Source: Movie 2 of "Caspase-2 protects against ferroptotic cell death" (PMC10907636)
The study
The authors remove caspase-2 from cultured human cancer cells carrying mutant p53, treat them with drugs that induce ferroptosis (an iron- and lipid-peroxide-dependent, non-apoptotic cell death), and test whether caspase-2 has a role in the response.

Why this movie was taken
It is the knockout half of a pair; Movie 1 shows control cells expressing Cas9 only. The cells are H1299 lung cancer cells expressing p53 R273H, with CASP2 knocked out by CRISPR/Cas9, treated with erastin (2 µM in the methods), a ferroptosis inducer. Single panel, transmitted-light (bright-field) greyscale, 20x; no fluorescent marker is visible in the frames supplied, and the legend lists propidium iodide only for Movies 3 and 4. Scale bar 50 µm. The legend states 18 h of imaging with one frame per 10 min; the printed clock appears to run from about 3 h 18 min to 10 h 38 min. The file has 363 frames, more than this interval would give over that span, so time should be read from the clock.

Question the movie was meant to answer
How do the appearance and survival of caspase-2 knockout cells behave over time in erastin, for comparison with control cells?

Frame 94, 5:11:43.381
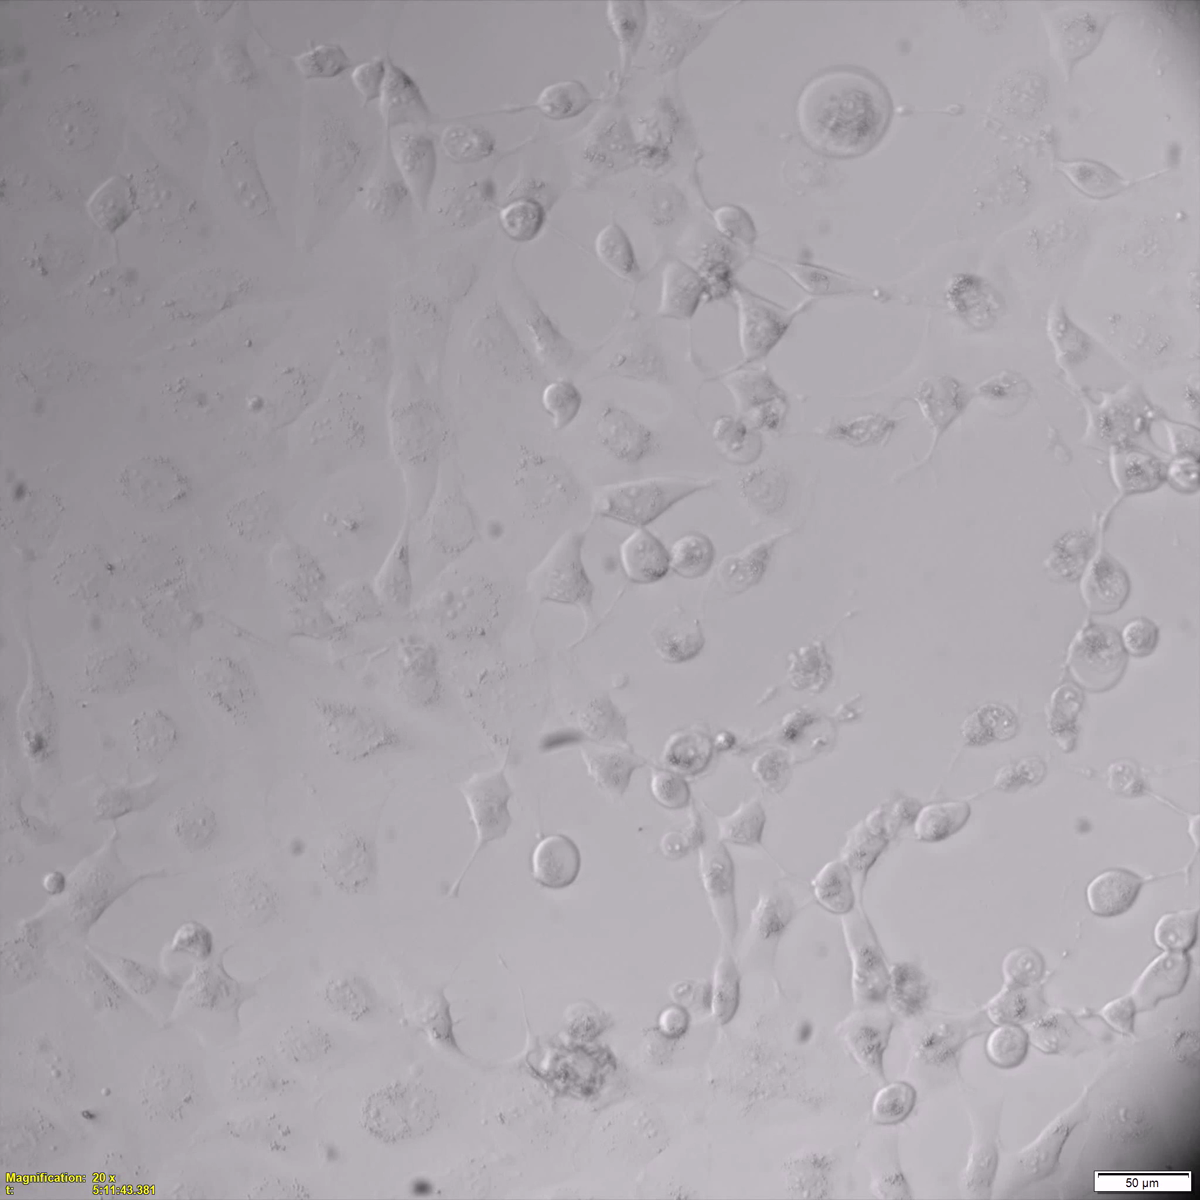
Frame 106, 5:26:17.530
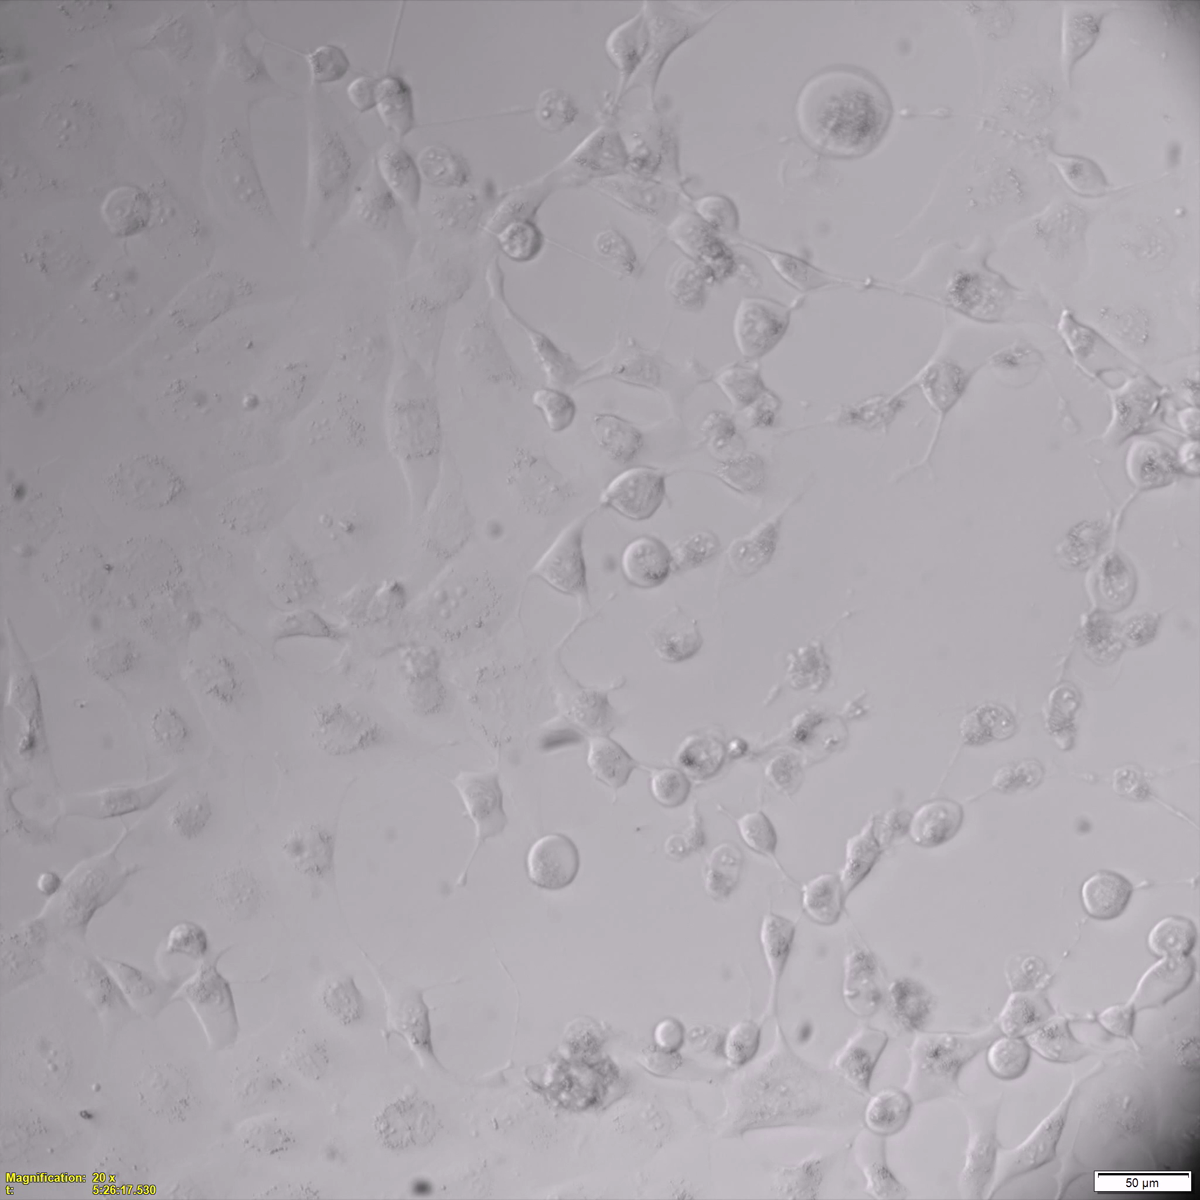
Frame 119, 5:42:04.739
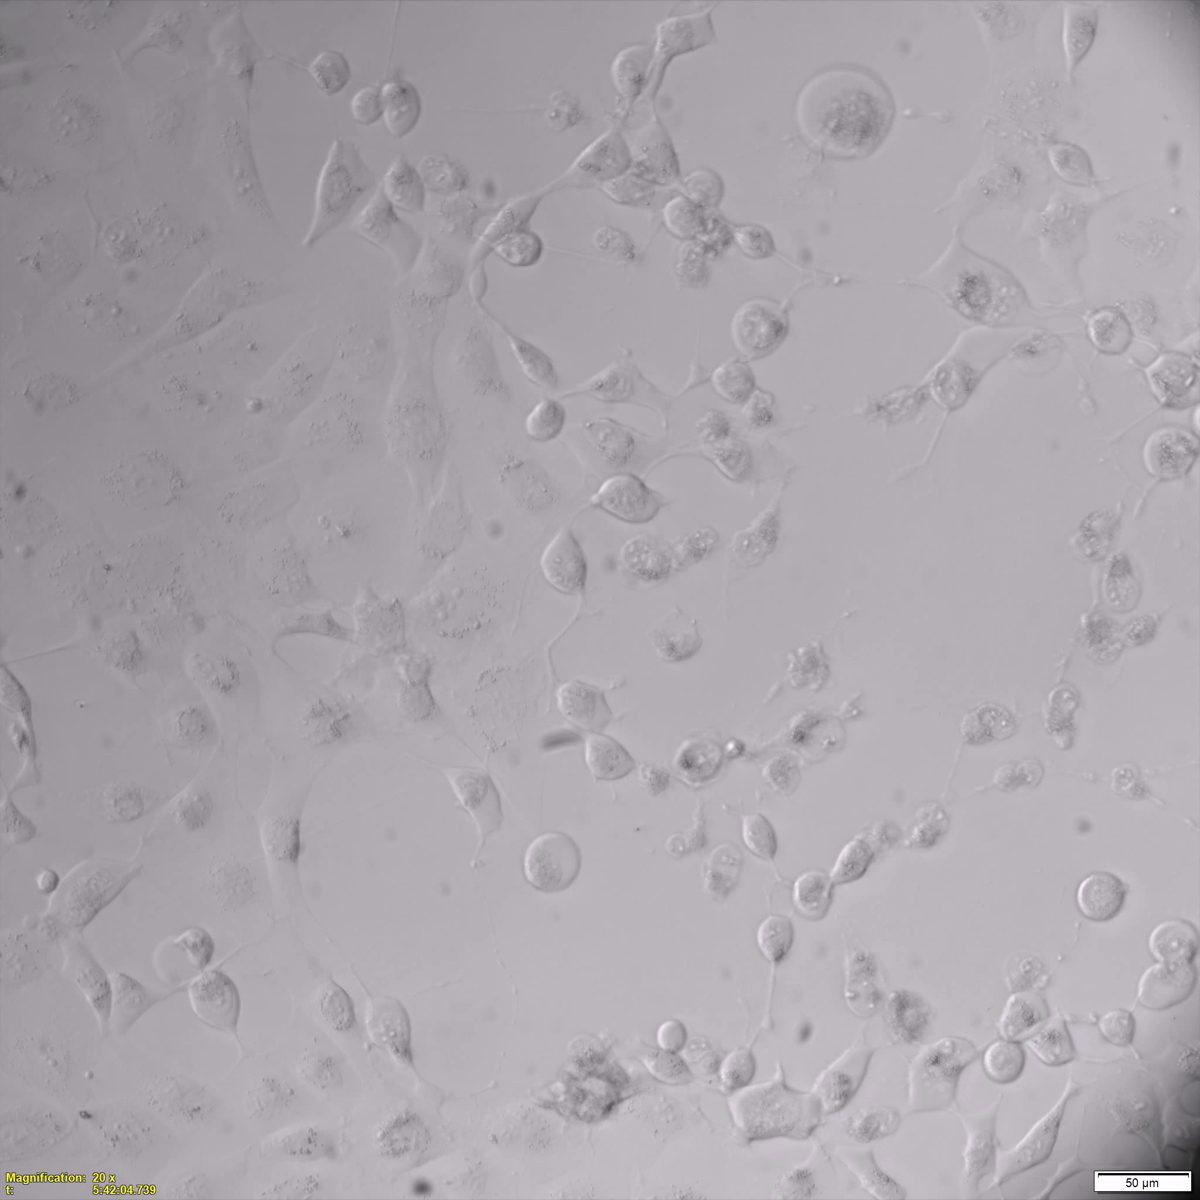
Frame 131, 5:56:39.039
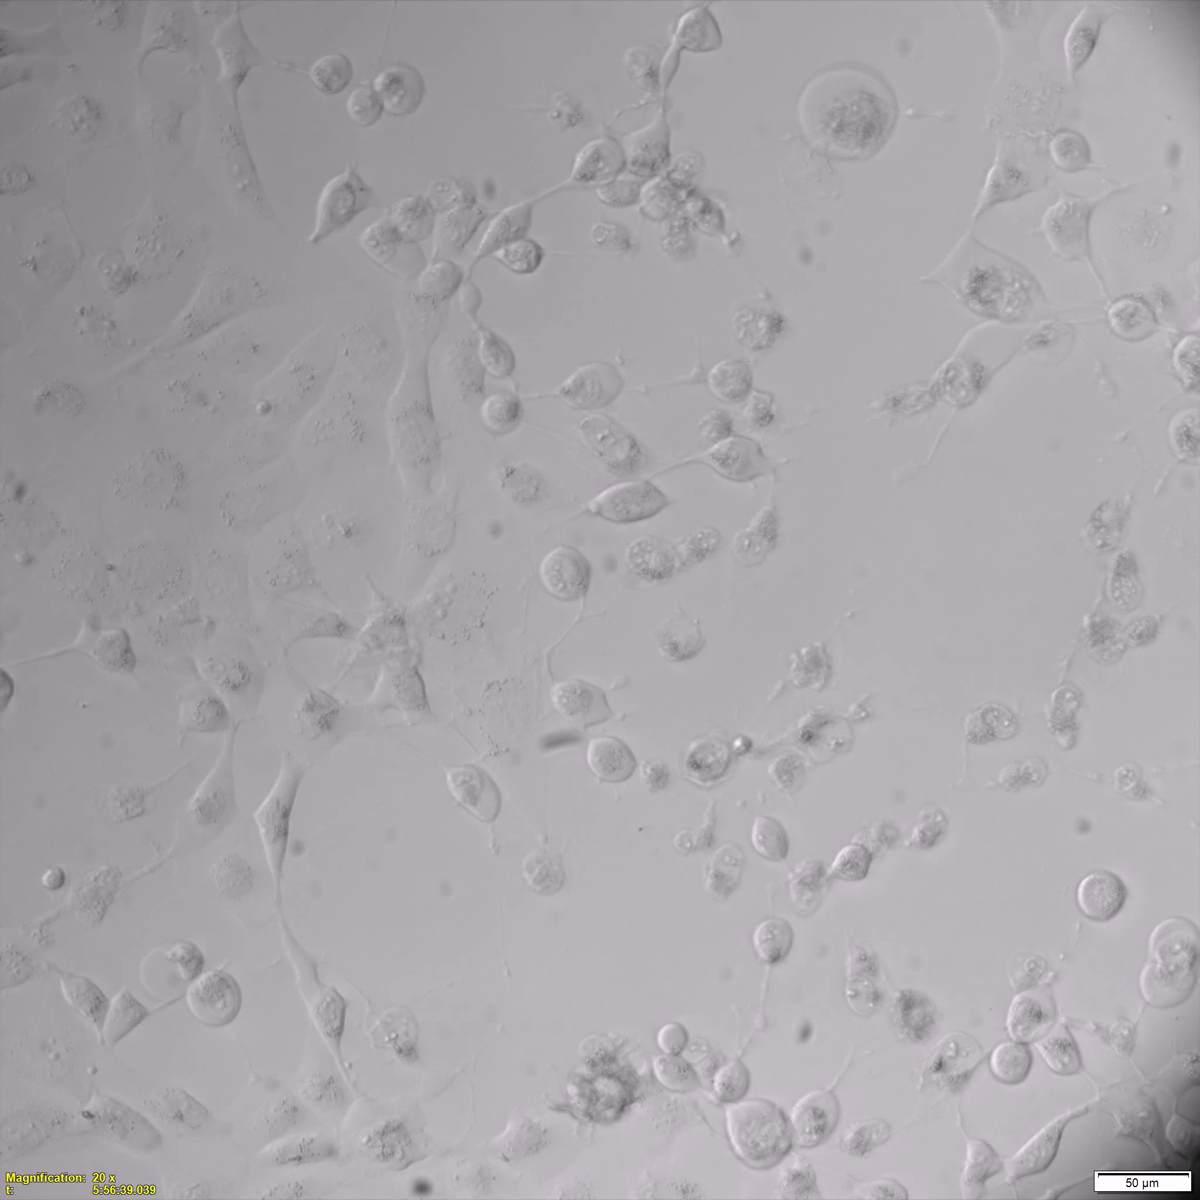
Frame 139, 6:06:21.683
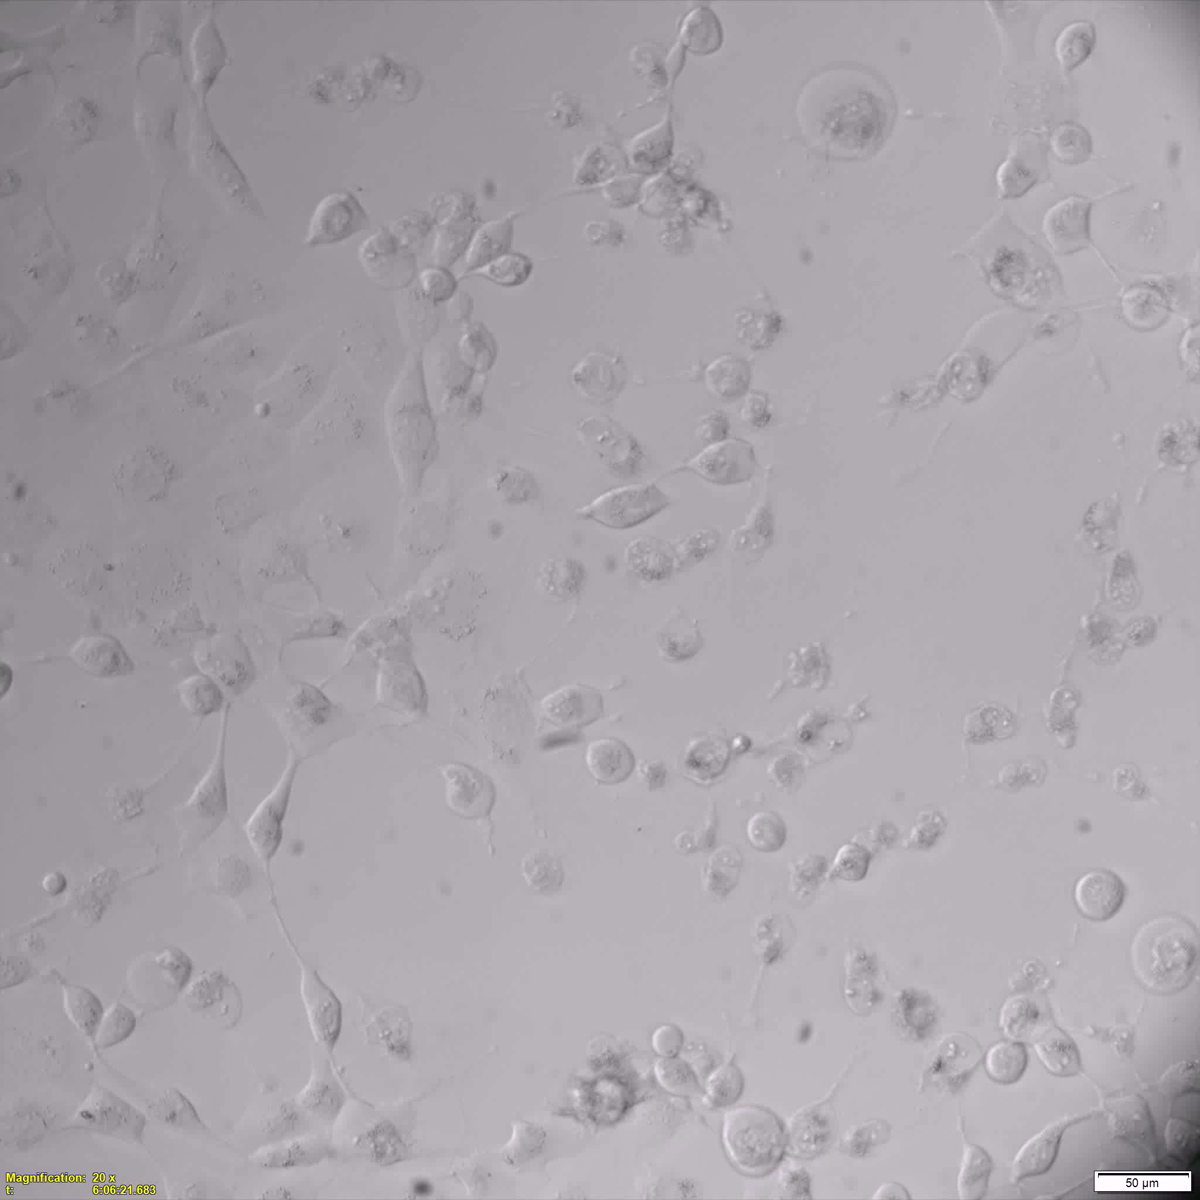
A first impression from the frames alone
A chain cell that looks lumpy regains a smooth outline and outlives ruptured cells on both sides. Seen: at frames 94-106 the spindle between the large lower sphere and the upper chain cells looks lumpy and granular. At frames 114-119 a sharp, smooth spindle is in that place, and it rounds into a refractile sphere by frames 125-139. Its upper neighbours are granular by frame 119 and its lower partner by frame 131, yet it holds its margin to frame 187 and turns granular only by frame 197, well over an hour after both sides failed. Inference: either transient surface damage was repaired (ESCRT-III repair is known to delay ferroptosis in other cells), or the lumps belonged to an overlapping dead neighbour. In either case, close contact with remnants did not quickly kill this cell.

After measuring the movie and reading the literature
Rounding cell outlives burst neighbours; no repair seen
One cell that seemed to heal a lumpy surface showed no visible rupture to heal: it was a thinly spread cell pulling itself into a ball beside the debris of a burst neighbour, and it burst about 80 minutes after the last cell touching it.

The repair idea needs a test that this movie cannot give: no dye, calcium or membrane marker reports on the cell, so a small leak is untested. What can be checked is whether it visibly ruptured and recovered. It did not.

Caspase-2-deficient H1299 cells in erastin contract, round up and burst. The cell in question, second in a chain, is one continuous cell. An organelle cluster inside it was followed from frame 60 to 200, matching at 0.95 or better between 86 and 196. At frames 60-75 the cell is spread thin and its granules show plainly. It then pulls in to a spindle and later a ball. Meanwhile its upper neighbour withdraws over its left edge and bursts at 89-90, leaving blebs and fringe. Granules, an angular contracting edge and, by inference, neighbour debris make the 'lumpy' look at 94-106. As the cell thickens, its outline smooths.

Its contrast climbs through this period: the worst four-frame ratio is 0.98, against 0.61-0.91 at 7 of 7 visible ruptures, including 0.69 at its own rupture at 196-197. Two of the seven (0.89, 0.91) are barely separable from harmless drift, so this test excludes an overt rupture, not a subtle one.

The late survival is real: about 130 min after the upper contact cell and 79 min after the lower. Across the field, neighbouring remnants settle closer in time than chance (37-39 against 89-92 frames). Only 4-5 of 92-94 patches lag both nearest neighbours by as much, fewer than shuffling predicts (15-16%), so the cell is uncommon but not alone. Patch timing is approximate and misplaced this very chain by 6-20 frames. Two other stragglers were confirmed by eye, one touching its burst neighbours and one only near them. One Cas9 control cell repeats the whole sequence, so caspase-2 loss is not required for it; one PI-negative spindle among PI-positive remnants in Movie 4 repeats the survival only.

The paper reports ballooning then bursting; Fig. 2c gives field stills, and Supplementary Fig. S2 has no imaging. The nearest known paper, PMC8167089, already describes rounding before rupture, uneven timing and ESCRT-III delay; PMC11947162 and PMC11639682 describe spread between cells. Nothing is left as new.

Verdict: the same-cell track and late rupture are confirmed, 'regains' is not, the overlap reading is favoured, and repair has no support here.

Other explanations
1) Membrane damage repaired, e.g. by ESCRT-III (about 4%). For: known in other ferroptotic cells. Against: no visible rupture; margin, tail and organelle cluster persist. Untested: a leak without shape change.
2) Reversible blebbing of this cell itself (about 6%). For: left edge corrugated at 97-111. Against: it adjoins the neighbour's remnant and flattens as the cell rounds.
3) Two cells confused (about 1%). Against: landmark match at least 0.95.
4) Focus or compression (about 1% as the whole cause). Compression blocks at 88-90 soften outlines, but adjacent cells stay sharp.
5) As to the lag: protection of this particular cell. Not excluded, not needed. Two other stragglers checked by eye: a cell near x 620, y 510 ruptures only by frame 362 though neighbours burst by 113 and 170 (near, not clearly touching), and a sphere near x 1000, y 1065 touching three cells burst by 125, 140 and 170 lasts to between 228 and 240.

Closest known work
Nearest: PMC8167089 (opened). Same: erastin or RSL3 cells round up then rupture, with heterogeneous timing, and ESCRT-III delays death. Differs: NIH-3T3 and others with calcium, PI and CHMP4B reporters; here no reporter and no evidence of repair. Left as new: nothing beyond one more example of rounding, in one cell.
PMC11947162 (opened): ferroptosis reaches directly adjacent cells with a delay; differs in using optogenetic donor cells, whereas here every cell is drugged.
PMC11639682 (opened): erastin deaths are spatially coupled; a check shows similar local clustering, but cell type and scale differ.
Abstracts only: PMC9622947, PMC13440254 and PMC13503882.

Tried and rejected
Cell swap: rejected by tracking. Repeated frames: none; smallest mean frame difference 0.34 grey levels. Contrast as a universal rupture detector: rejected, since 2 of 7 ruptures give only 0.89-0.91. Automatic rupture times for the target chain: not trusted, so those were called by eye. 'Unique survivor': rejected by checks. Failed scripts were redone. The late sphere in a check ends with shrinkage and discrete blebs, unlike ballooning; not pursued.

